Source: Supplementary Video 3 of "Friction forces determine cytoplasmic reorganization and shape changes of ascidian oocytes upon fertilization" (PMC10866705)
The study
The authors film oocytes of the ascidian Phallusia mammillata before and after fertilization, and combine imaging, mechanical measurements and theory to ask how the cell cortex and cytoplasm behave. They focus on the contraction pole (CP), a region at the vegetal pole where maternal mRNAs collect.

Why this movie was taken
It is part of the basic description of actin and myosin II in one otherwise untreated oocyte, without its chorion, injected with two mRNAs. Left, green: Utrophin-mNeonGreen, marking actin. Right, magenta: iMyo-mScarlet, marking myosin II. Both panels show the same cell in central confocal sections, 16 s apart. The text at top left reads "Unfert." in the first frame and 14:08 in the last, apparently min:s after fertilization; a phase label such as "CP absorption" can appear at top right. The caption gives a 30 µm scale bar. The animal and vegetal poles are not labelled in the frames seen.

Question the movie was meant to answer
Where in the oocyte are actin and myosin II before and after fertilization, and do their distributions or the cell outline change over time?

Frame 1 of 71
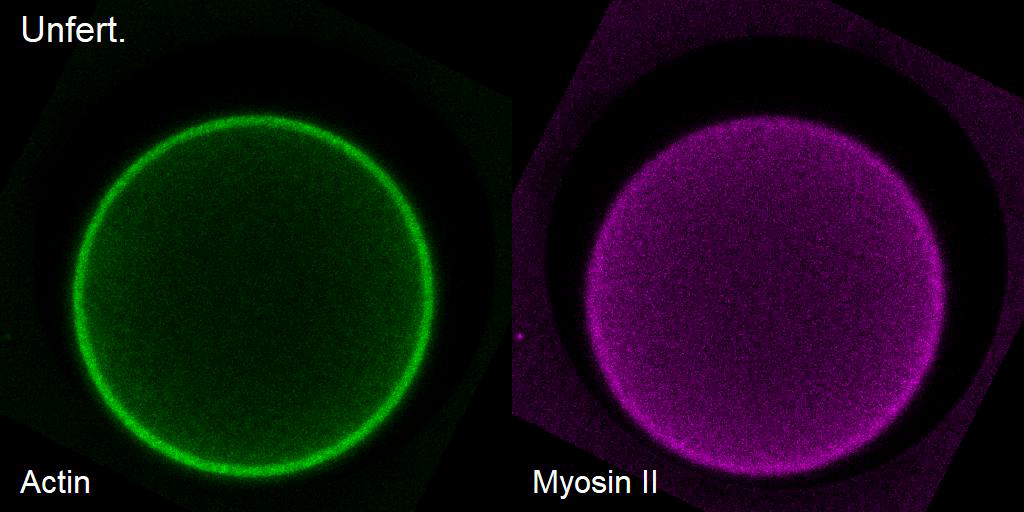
The unfertilized *Phallusia* egg is mechanically at rest, enclosed by a continuous shell of cortical actin that shows no clear sign yet of where contraction will occur. Utrophin-mNeonGreen binds F-actin and traces an unbroken rim around a nearly perfect circle (length and width equal to within 1%), which suggests roughly uniform cortical tension. The rim is smoothly graded, about 20% brighter on one side than on the opposite one; the background outside the cell is also brighter there, so uneven illumination could contribute. Unfertilized eggs in the study's companion movies carry a small actin-rich patch at the animal pole, but no such patch lies in this section.

Myosin II, reported by iMyo-mScarlet, is spread through the cytoplasm and is richer in a broad band beneath the surface, with only a faint edge at the cortex, graded in the same direction. Much of this signal may be unbound probe or inactive motor. The dim centre could reflect yolk exclusion or light loss through a thick, yolky cell, so I would not read it as a true absence of myosin.

From other work, ascidian eggs wait in metaphase of meiosis I (PMC7760350), and fertilization makes cortical actin contract toward the vegetal pole, carrying the mitochondria-rich myoplasm with it (PMC8884010). The experiment asks whether this actin shell and the subcortical myosin become polarized, and whether the cell's shape follows. This frame is the baseline for that comparison.

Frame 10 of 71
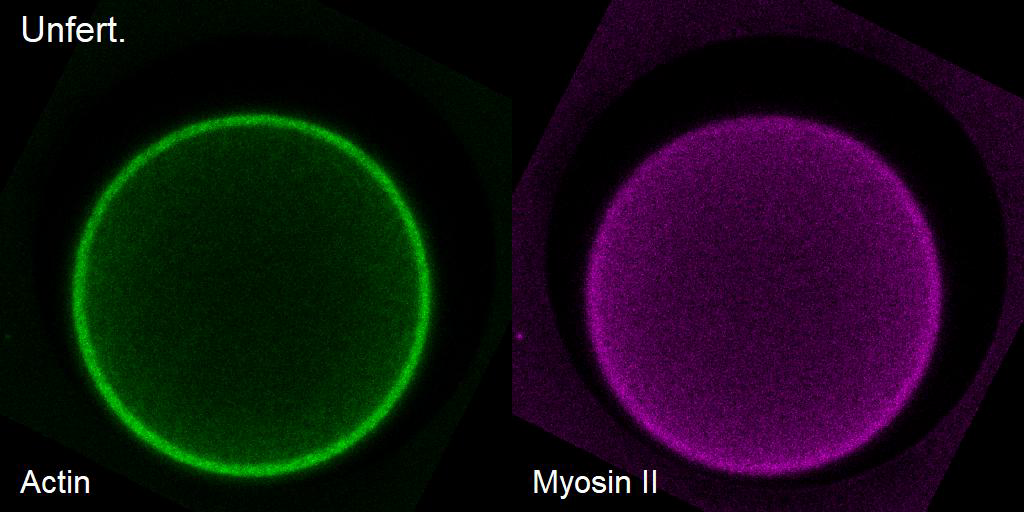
The oocyte stays in its resting state for these roughly two and a half minutes (nine 16 s intervals). Its Utrophin-marked actin shell remains continuous, the myosin II probe stays mostly cytoplasmic and richest toward the periphery, and the outline remains round, with no displacement beyond the small jitter between frames.

That stability is informative, because a cortex that turns over its actin within tens of seconds to minutes, as in many other animal cells, would have to be actively maintained to look this constant. Probably filament assembly and loss are balanced, and whatever tension the cortex carries is nearly even around the cell, so it has no reason to flow. These images cannot measure turnover or tension directly. No patch of cortex recruits extra myosin II and no contraction begins spontaneously, so any polarization seen later can be compared with a steady baseline in this same cell.

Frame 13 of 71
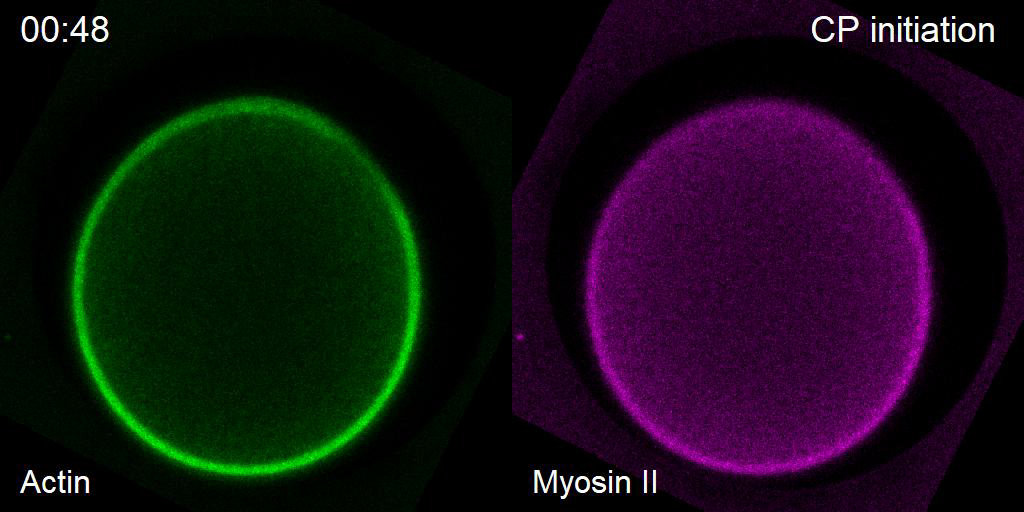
Fertilization has broken the egg's mechanical symmetry. Within 48 s on the movie's clock, the cortex has begun to contract unevenly. At 00:16 the egg is still almost round, but actin already dims in a short stretch of cortex along one upper shoulder. By 00:32 this gap has deepened and the shoulder flattens slightly, and by 00:48 the egg has lengthened by about 4% and narrowed by about 3%, tapering toward the upper end. Utrophin now marks a dimmer, more diffuse cortex over that whole end and a brighter, tighter one at the opposite end, while myosin II sharpens modestly along the flanks and lower cortex.

Probably a fertilization calcium wave activates cortical myosin, perhaps via RhoA. The better-armed cortex would then squeeze the incompressible cytoplasm toward the weaker cap, which bulges, while actin is pulled away from it. Because depletion starts as a local gap beside the upper pole rather than across the whole end at once, local disassembly or rupture may come first; in a companion movie of another egg, a hole in the actin cortex likewise opens beside the animal pole and widens. The actin-poor end is probably animal and the enriched end vegetal, but no contraction pole bulge is visible yet to confirm this.

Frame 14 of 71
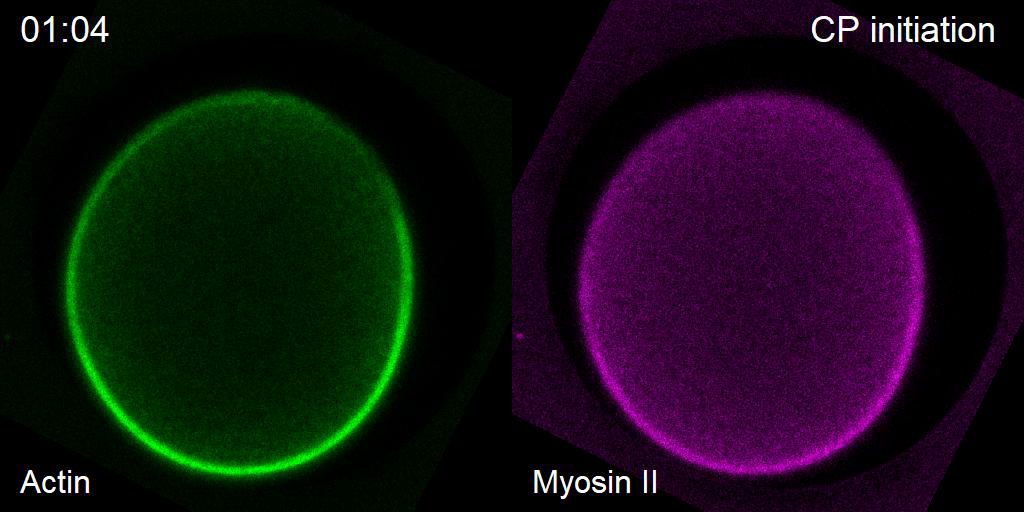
The actomyosin cortex is continuing to pull toward one end of the egg. In these 16 s the Utrophin signal fades further over the upper cap and shoulders, most clearly on the right shoulder, so the bright cortex now begins lower on the flanks and is strongest around the opposite end. Myosin II follows the same pattern: its rim sharpens along the lower flanks and base but is barely distinct at the top, although the cytoplasm there still contains probe.

Actin and motor enriched together fit a contracting cortex that draws in material from the depleted cap, a flow that would reinforce itself by concentrating myosin. Without trackable cortical features, local actin loss at the cap and recruitment at the base remain possible, and both could accompany flow. The egg lengthens only slightly more, its weakened end still bulging into a blunt taper. The enriched end is the likelier vegetal pole, but it remains smoothly rounded, without a distinct contraction pole.

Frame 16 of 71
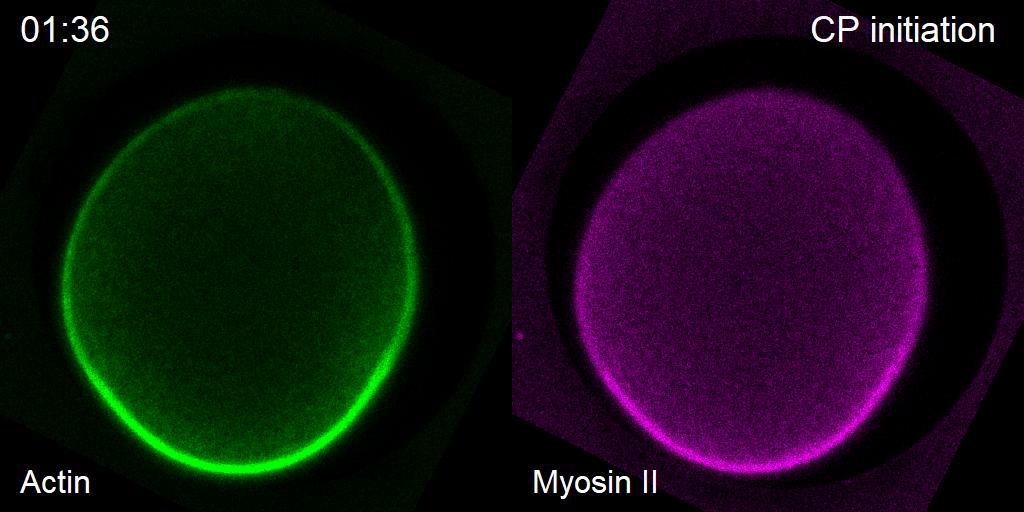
The contracting actomyosin cortex is gathering into a cap at the presumed vegetal pole. Over 32 s, the upper edge of the strong Utrophin signal retreats from the mid-flanks to the lower third of the egg, while the remaining arc brightens and thickens. Myosin II becomes concentrated along the same arc.

The lower flanks straighten as the egg widens slightly just above them, with little change in length. A tense cap drawing inward would probably displace cytoplasm toward the softer flanks it has just vacated. Depletion above with enrichment below strengthens the case for vegetal-directed cortical flow, although local disassembly and recruitment could still contribute.

The opposite cap now shows a thin but continuous actin rim, including the right shoulder, so its earlier blurred appearance was not complete actin loss; it may be rebuilding cortex or simply sit better in the section. The "CP initiation" label supports the polarity assignment, but no distinct contraction pole protrudes yet.

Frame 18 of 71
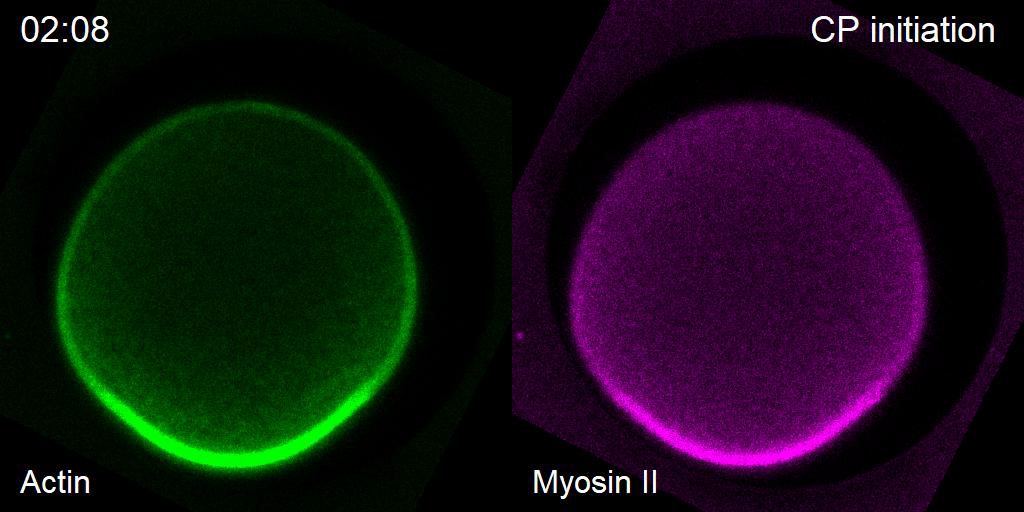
The actomyosin cap is now compacting and starting to reshape the presumed vegetal end. In 32 s the edges of the Utrophin-rich arc draw closer to the pole as the arc thickens and brightens, and myosin II strengthens within the same boundaries. The cortex beside the cap bulges into shoulders, while the cap's sides flatten until they are almost straight. A sharp change in tension at the cap's rim would explain this: a tight, contracting patch cinches inward while softer neighbouring cortex yields to displaced cytoplasm.

The egg shortens by roughly 5%, mostly in the second 16 s, with little change in width in this section, and its opposite end loses its taper and rounds up. That end keeps a thin, continuous actin rim, so it is probably regaining some tension, or pressure is falling there as the shoulders fill. A diffuse actin haze above the cap could be filaments entering the cytoplasm or out-of-focus cortex. The cap is a broad blunt cone, probably the forming contraction pole, but has no separate neck yet.

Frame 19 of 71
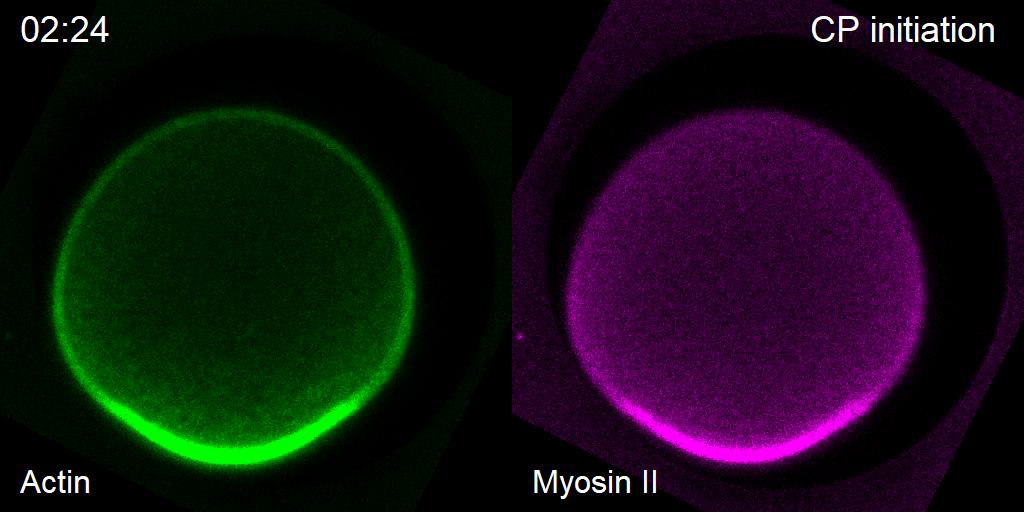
The actomyosin cap keeps contracting, drawing its edges poleward faster than the egg as a whole changes shape. In 16 s the Utrophin-rich arc loses roughly a tenth of its span and thickens slightly, while myosin II stays confined to the same shrinking arc. That fits a network being compacted by its own motors, although recruitment at the pole with loss at the edges could contribute. The cap signal is saturated at its centre, so its brightness cannot settle this.

The egg shortens by about 3% but widens by only about half a percent in this section, less than constant volume would require if it were symmetric about its axis. Cytoplasm is probably being pushed into the softer shoulders, which now bulge just beyond the cap's straight sides, and perhaps also out of the plane seen here.

The actin haze above the cap grows denser, and the myosin II signal in the same cytoplasm rises more weakly alongside it. Filaments and motors may be shed or carried inward from the compacting cortex, or filaments assembled locally; out-of-focus cap could also contribute. The contraction pole remains a blunt cone without a neck.

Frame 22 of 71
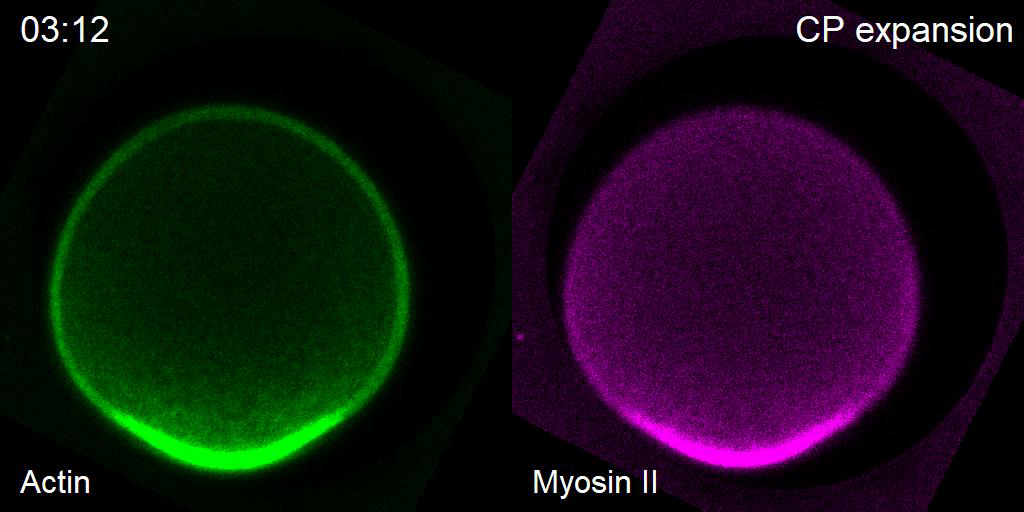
The contraction pole is passing from compaction to outward bulging. The Utrophin and myosin II cap narrows over the first 32 s, then nearly holds its span. The egg stays squat until 02:56, shortest near 02:40, but by 03:12 it has lengthened by about 3% and narrowed by about 1%, reversing the earlier shortening. The cap now projects as a blunter-tipped cone whose sides are straight where they meet the shoulders, so there is no neck yet.

A cap still rich in actin and myosin yet pushed outward suggests the force balance has shifted. Probably the rest of the cortex, whose thin actin rim is now continuous and fairly even, has regained enough tension to press cytoplasm into the pole. Relaxation of the cap, or buckling of a layer beneath it, could also do this; probe intensity does not report tension, and one 16 s step is a short trend.

The cytoplasm above the cap now carries roughly twice the actin signal it had at 01:20, and about a third more myosin II. Both parts of the actomyosin network may therefore extend inward from the cap, although blur from the bright, saturated cortex could supply some of this haze.

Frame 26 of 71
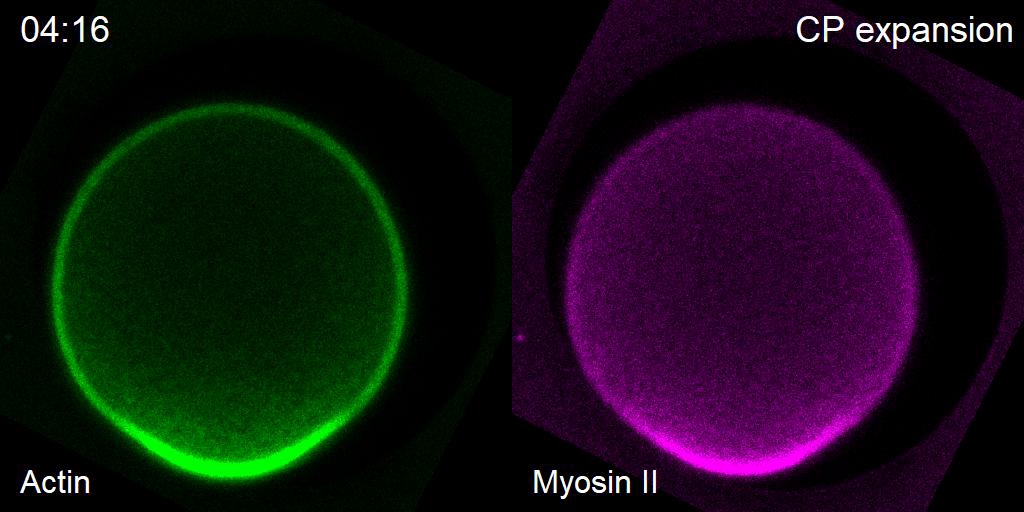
The contraction pole continues to push outward, now steadily, which strengthens the case that the reversal at 03:12 was a real change in force balance. Over 64 s the egg lengthens by a further 3% and narrows by about 1%, roughly as constant volume requires, so cytoplasm is probably moving from the flattening shoulders into the pole.

Compaction has largely ended: the Utrophin-rich cap keeps a similar span or narrows slightly, but its brightest layer becomes thinner and its edges fade. Myosin II remains concentrated there, with a softer boundary at the sides. Probably the cap is losing filaments, while tension in the surrounding continuous cortex presses cytoplasm into it. Stretching could also thin the cap, and a deforming layer beneath could push it out.

The actin haze above the cap starts to weaken, while the weaker myosin II haze still rises slightly. A purely optical spill from the cap would be expected to fade with it, so part of the myosin haze may be motor that has left the cortex or persists in deeper cytoplasm; because the myosin cap is saturated, this is only a guess. The pole remains a broad cone without a true neck.

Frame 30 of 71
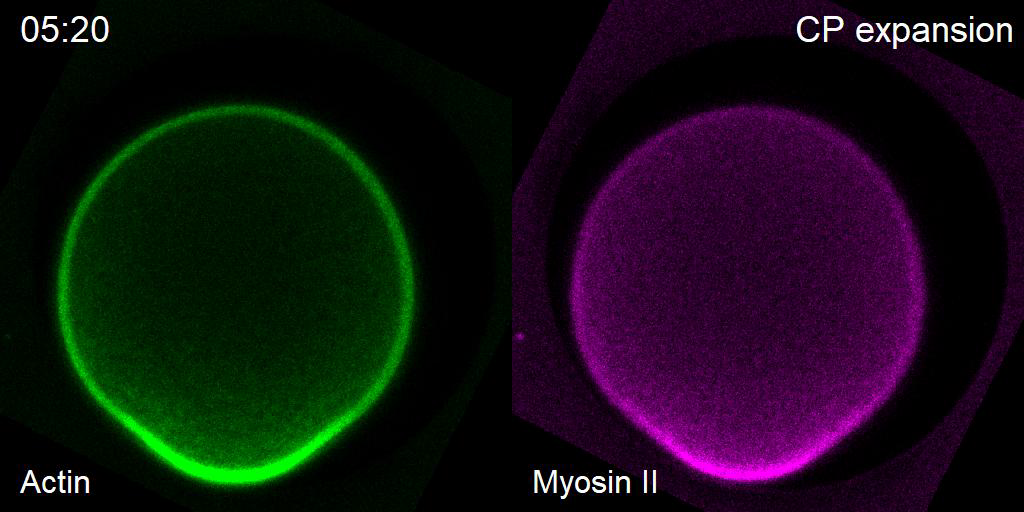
The contraction pole keeps growing outward and is becoming a more distinct protrusion, mainly through local reshaping of the vegetal end. Over 64 s the egg lengthens only about another 1–2% with almost no change in width. Meanwhile the pole's tip curves more tightly and its flanks straighten, becoming slightly concave where they join the body. Cytoplasm for the bulge is therefore probably drawn largely from these flattening shoulders, rather than squeezed out by narrowing of the whole egg.

The cap's contractile material appears to be thinning: the brightest Utrophin layer tapers along the flanks, and the strongest myosin II signal is increasingly confined to the tip. Filament and motor loss, or stretching of the cap, would both fit. The continuous cortex elsewhere could supply the opposing tension, but a buckling layer beneath the pole would also produce inward-curving sides, and neither marker reveals it. The actin haze weakens slightly further. The junction now begins to look like a shallow neck.

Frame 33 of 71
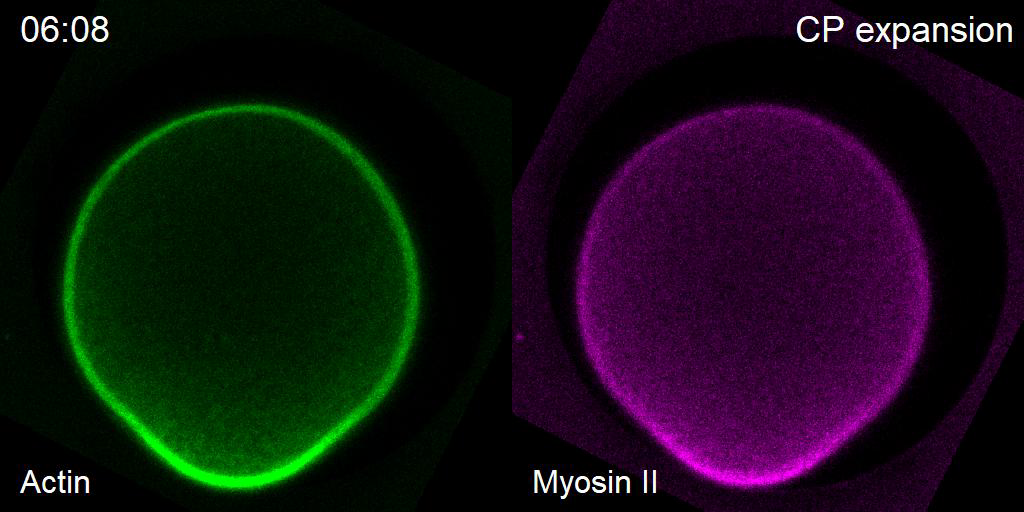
The contraction pole is still expanding, but slowly, while the actomyosin that built it declines. Over 48 s the egg lengthens by only about 1% with no clear change in width, so the pole is probably still filling from the adjoining shoulders, which flatten further. Its flanks remain straight to faintly concave; the shallow neck suggested at 05:20 has hardly deepened.

The cap's myosin II signal weakens measurably and thins, but the tip still carries nearly twice the signal of the flanks. The brightest Utrophin layer also thins, especially along the flanks, and actin stays clearly enriched at the pole. Motor loss accompanied by filament disassembly would explain this. Stretching alone is unlikely to account for the dimming, because the pole grows so little. Saturated actin signal at the tip prevents a fair comparison of the two rates.

A bulge that persists as its contractile cap fades probably depends less on active contraction there, and more on tension in the surrounding cortex or a deformed layer beneath the pole. Substantial motor remains, however, so contraction of the cap is not excluded. The actin haze above the cap and the weaker myosin haze both become fainter, as expected if the network is disassembling or dispersing.

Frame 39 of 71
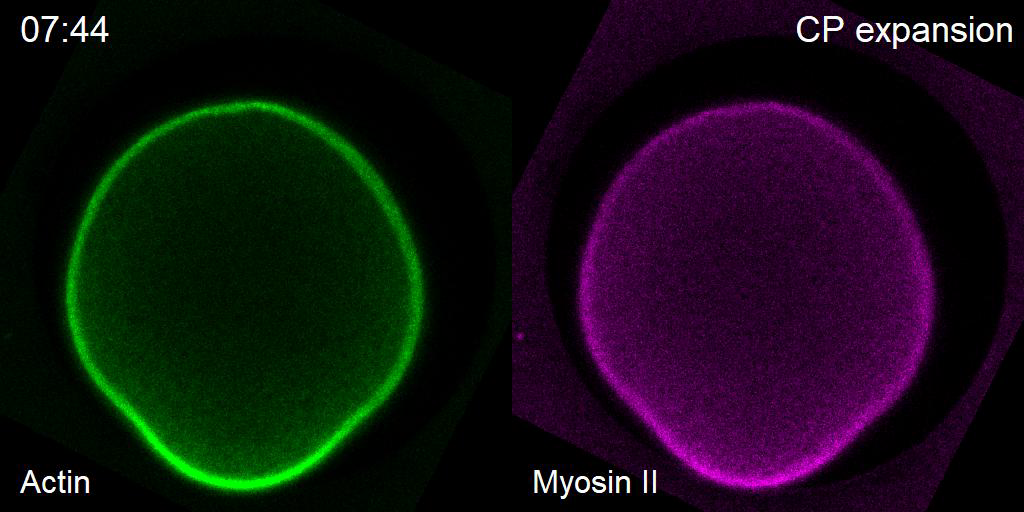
The contraction pole is now being sculpted more than lengthened, while a second actomyosin focus forms at the opposite, presumed animal, end. Over 96 s the egg's length grows by only about 1%, but the pole's flanks become more concave, especially on the left, so the shallow neck has now deepened. The cap's bright Utrophin layer thins further along those flanks, its haze fades, and tip myosin II declines to about 1.6 times the flank level. Inward curvature growing as the motor declines favours passive shaping, such as cortical tension elsewhere acting with a stiff or buckling layer beneath the pole, although the remaining motor could still contract at the cap or neck.

By 07:28, and more clearly by 07:44, the opposite cortex forms a small peak beside a flattened shoulder. At the peak Utrophin brightens by about a third and myosin II by about a quarter, while the cortex on either side changes much less. A focal actomyosin patch at this place and time is probably a cortical response to the meiotic spindle, preparing first polar body emission. In companion movies of other eggs a polar body appears at the animal pole between about 05:30 and 09:00. Neither spindle nor polar body is visible in this section, so the link remains a guess.

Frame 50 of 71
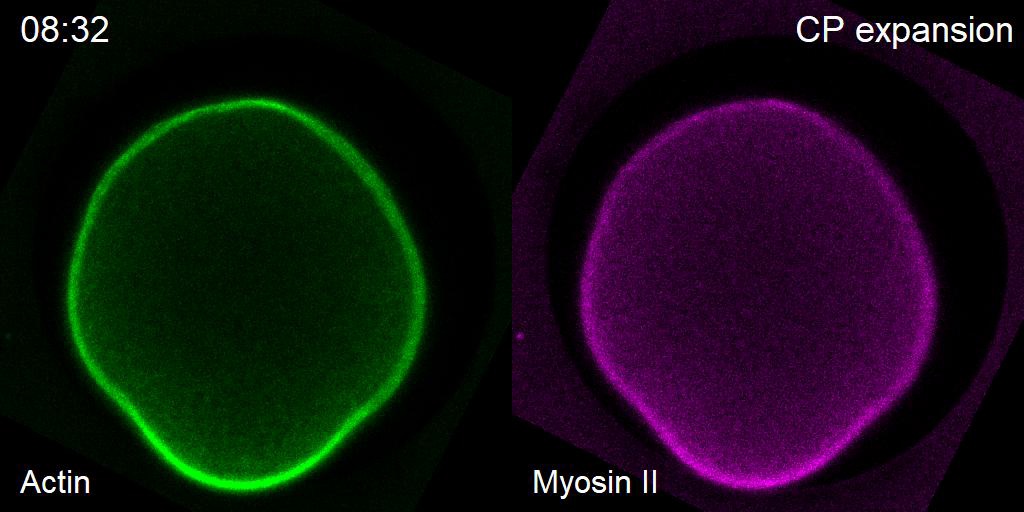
The contraction pole has almost stopped growing and now holds its shape, while the animal half keeps deforming. Over 48 s on the movie's clock, the egg's length and width change by less than 1% and the neck becomes slightly more concave. Utrophin still marks an actin-rich tip, and myosin II falls a little further there but remains about 1.6 times the flank level. A label at 08:16 identifies this bulge as the contraction pole, settling the vegetal assignment. Its persistence without renewed motor accumulation fits passive support from surrounding tension or a stiff layer beneath, with some help from the motor that remains.

At the opposite end, actin and myosin II continue to gather at the animal peak. The cortex flattens farther down both upper flanks, to the same extent on each side, leaving a blunt corner on the left above the flattened stretch. The actin rim stays continuous, and neither flattened zone recruits extra myosin II. Probably tension is being redistributed around the animal focus, with the focus drawing the cap into a peak and the cortex beside it straightening. The peak neither narrows nor pinches in this section, so polar body emission remains unconfirmed.

